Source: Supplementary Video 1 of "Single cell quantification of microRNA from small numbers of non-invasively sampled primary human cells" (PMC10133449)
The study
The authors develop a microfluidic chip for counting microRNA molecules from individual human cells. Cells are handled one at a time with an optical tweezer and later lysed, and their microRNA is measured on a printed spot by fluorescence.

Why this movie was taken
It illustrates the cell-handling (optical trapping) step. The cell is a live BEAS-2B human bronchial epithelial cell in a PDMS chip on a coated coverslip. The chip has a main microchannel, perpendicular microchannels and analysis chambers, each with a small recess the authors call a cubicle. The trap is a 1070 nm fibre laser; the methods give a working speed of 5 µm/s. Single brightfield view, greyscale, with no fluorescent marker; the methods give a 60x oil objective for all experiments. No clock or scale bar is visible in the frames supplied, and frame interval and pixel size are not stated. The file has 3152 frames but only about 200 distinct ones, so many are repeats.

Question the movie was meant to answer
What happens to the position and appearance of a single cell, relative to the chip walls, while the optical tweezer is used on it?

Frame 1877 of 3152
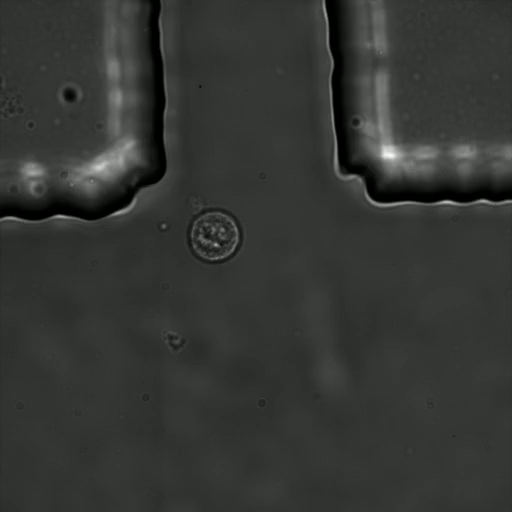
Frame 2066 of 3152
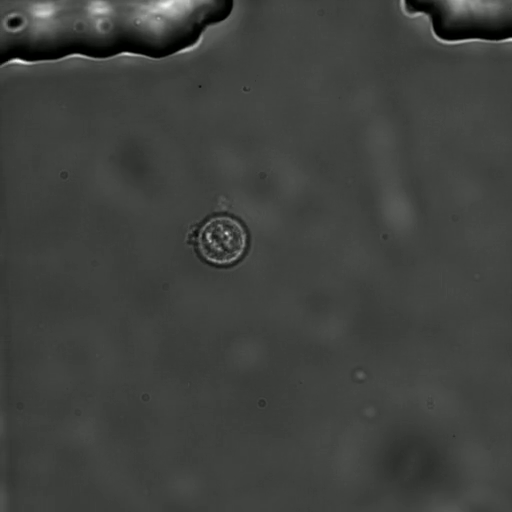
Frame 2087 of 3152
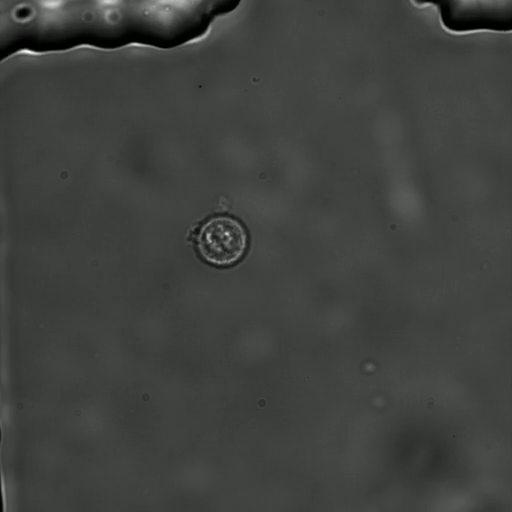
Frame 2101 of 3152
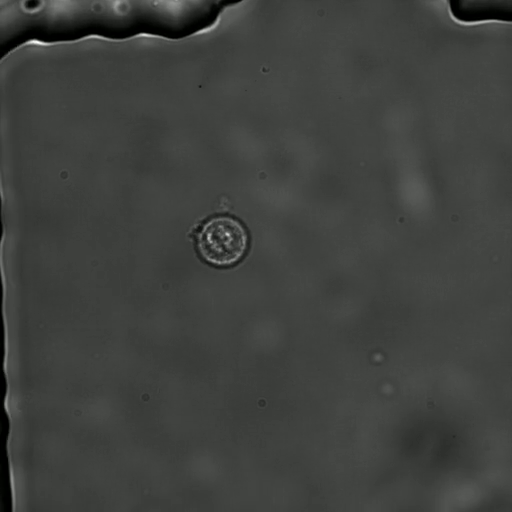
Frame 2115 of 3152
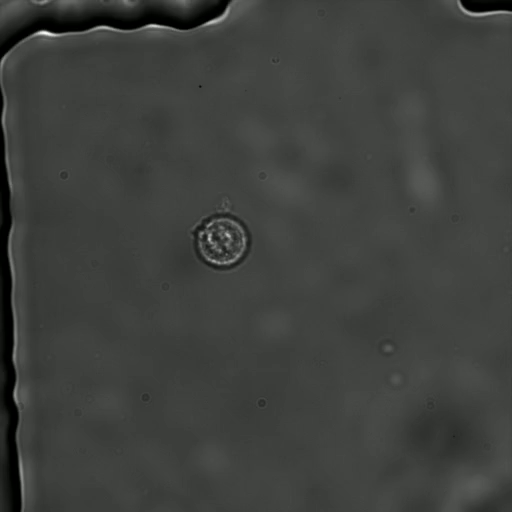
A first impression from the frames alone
The cell turns back away from the trailing position: a simple weathervane does not fit, and the cell may have a preferred orientation. Seen: read roughly from the sheets, the cluster sits about 35-40 degrees off the trailing pole during the long straight carry (1205-1877). It lies almost at the mouth-facing pole in 2066-2115, then about 20 degrees to its original side by 2311-2514. The granules turn with it. When the path straightens after 2115, the mouth-facing pole is nearly the trailing pole, so drag on the cluster should have kept it there. Instead the cell turned it away. In the straight channel it also never reached the trailing pole over many diameters. This weakens the weathervane reading in my notes. Inference: drag works against a restoring torque, perhaps optical torque on an uneven interior (nucleus, dense organelles), so the cell behaves like an angular spring. Drag on the second particle, which was on the leading flank during the turn and gone after the return, could have supplied the deflecting torque. The angles are estimates.

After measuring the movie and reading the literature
Towed cell swings with direction, at an offset
One cell towed by a laser trap, with debris stuck to its side, turned with 6 of 8 changes in towing direction while the debris stayed off the trailing side, much like an off-centre wind vane, and it showed no spring-back at the one clear stop.

Limits first. This is one cell in one movie. No clean cell is towed through a turn, the trap is never visibly blinked, and the only clear stop is three frames long inside the cubicle. The cause of the offset is therefore untested, and one forecast failed.

The first reader saw a trapped bronchial cell with debris on its side. The debris rode off the trailing pole in a straight tow, swung to the mouth-facing pole, then swung back. The reader inferred that a simple wind vane fails and that the cell acts like an angular spring.

The turning is real: granules and debris rotate together, and imposed rotations are recovered exactly. The debris sat at -31 degrees, reached +8 at frame 2149 and returned to -19 by 2305.

The stills hid the direction of travel. The stage moved diagonally between 1921 and 2179, so the trailing pole itself swung to about +40 degrees and back. The debris stayed about 36 degrees short of it during the turn, against 29.5 in the straight tow. Over the movie the cell turned the same way as the trailing pole in 6 of 8 direction changes: 4 of 4 before frame 2450 and 2 of 4 after. A second swing occurred without the second particle.

A vane with an offset, fitted on 1205-2311, predicted the next swing to 0.46 degrees in granules and 3.1 in debris; holding still gives 6.8 and 7.5. It was best of five models in 4 of 6 held-out tests. Time-shifting the direction record spoiled the fit in 27 of 27 shifts.

It lost two tests. In the slow approach to the cubicle it missed granules by 12.7 degrees, worse than an almost non-turning model (11.1). Trained on that late part, it missed the earlier part by 8.0, where an added spring gave 3.6. Some rivals were also weak because their fits collapsed.

Against a spring as the main cause: one speed rise barely changed the offset (35.4 to 33.2 degrees, where a fixed torque predicts about 21), and the cell held its angle at the final stop. The other stop is ambiguous. A weak spring, tilt or wall effect late in the movie remains possible.

So the reader is right that the debris does not simply trail. The turn-back itself, however, is the cell following its path, not evidence for a preferred laboratory orientation. The paper's six figures, supplementary text and the later Methods do not mention orientation. The nearest paper opened, PMC13671685, simulates trapped red cells without towing. This is ordinary low-Reynolds mechanics, of modest interest.

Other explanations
Cluster simply trails: 5%. The -31 deg plateau speaks against it; the reader is right here. It does beat the offset vane on granules 2545-3080 (11.1 against 12.7), but only as an almost non-turning fit.
Lab-fixed angular spring, the reader's inference: 20% as a contributor, 4% as main cause. For: offset plus spring wins 1 of 6 held-out tests (3.6 against 8.0 deg) and has lower BIC in several fits. Against: it loses the other 5 of 6, with spring origins from -49 to +68 deg; offset hardly changes in the one speed step; no return at 1 of 1 clear stop, where its best fit implies about -3 deg per frame. A second stop (2467-2515) is ambiguous: granules +3, cluster -4 deg, focus changing.
Constant optical torque plus vane: under 5%; loses all 6 tests to the offset vane.
Second debris particle as deflector: under 10%. Contact is about 1987-2245, but turning starts at 1891 and recurs at 2323-2449 without it.
Side-wall shear or contact: under 5% for the open-chamber turn, 25% as a contributor after 2545.
Tilt or focus change distorting angles after 2497: 30% as a contributor; cluster-to-granule angle changes from -47 to -59 there.
Tracking artefact in 1873-2449: under 2%.
Active rotation by the cell: under 2%, not directly tested.

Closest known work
Nearest opened: PMC13671685 (passages), simulated trapped red cells. Same: single trap, viscous drag, orientation; a near-axisymmetric cell has no restoring torque about the beam axis. Differs: no towing, no debris, flow not modelled. What is left as new is only the measured time course of one towed, debris-tagged cell through 8 direction changes.
PMC6911073 (opened, passages): E. coli held along or across flow; orientation is imposed by an oscillating or double trap.
PMC6187456 (opened, passages): review of cell transport and rotation by multiple traps; rotation is driven.
PMC7612066 (abstract only): isotropic spheres remain free to spin in the trap.
Nine searches gave no towed cell with a debris vane; only titles and openings were screened. That a body held off its centre of drag aligns with flow is established mechanics.

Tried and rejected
Zero-displacement frames about every 126 file frames were keyframe repeats and were removed. Five models with several starts over six held-out tests: the offset vane wins 4, plain vane 1, offset plus spring 1. The clean cell before frame 490 cannot test following because direction was constant; its granules nevertheless changed by 10-13 deg before contact, with falling similarity to earlier views, perhaps tilt, which the vane model does not explain. Movie 2 as a no-tow control fails: lysis, bubbles and cuts. Pixel size and frame interval are unknown, so no torque is given.

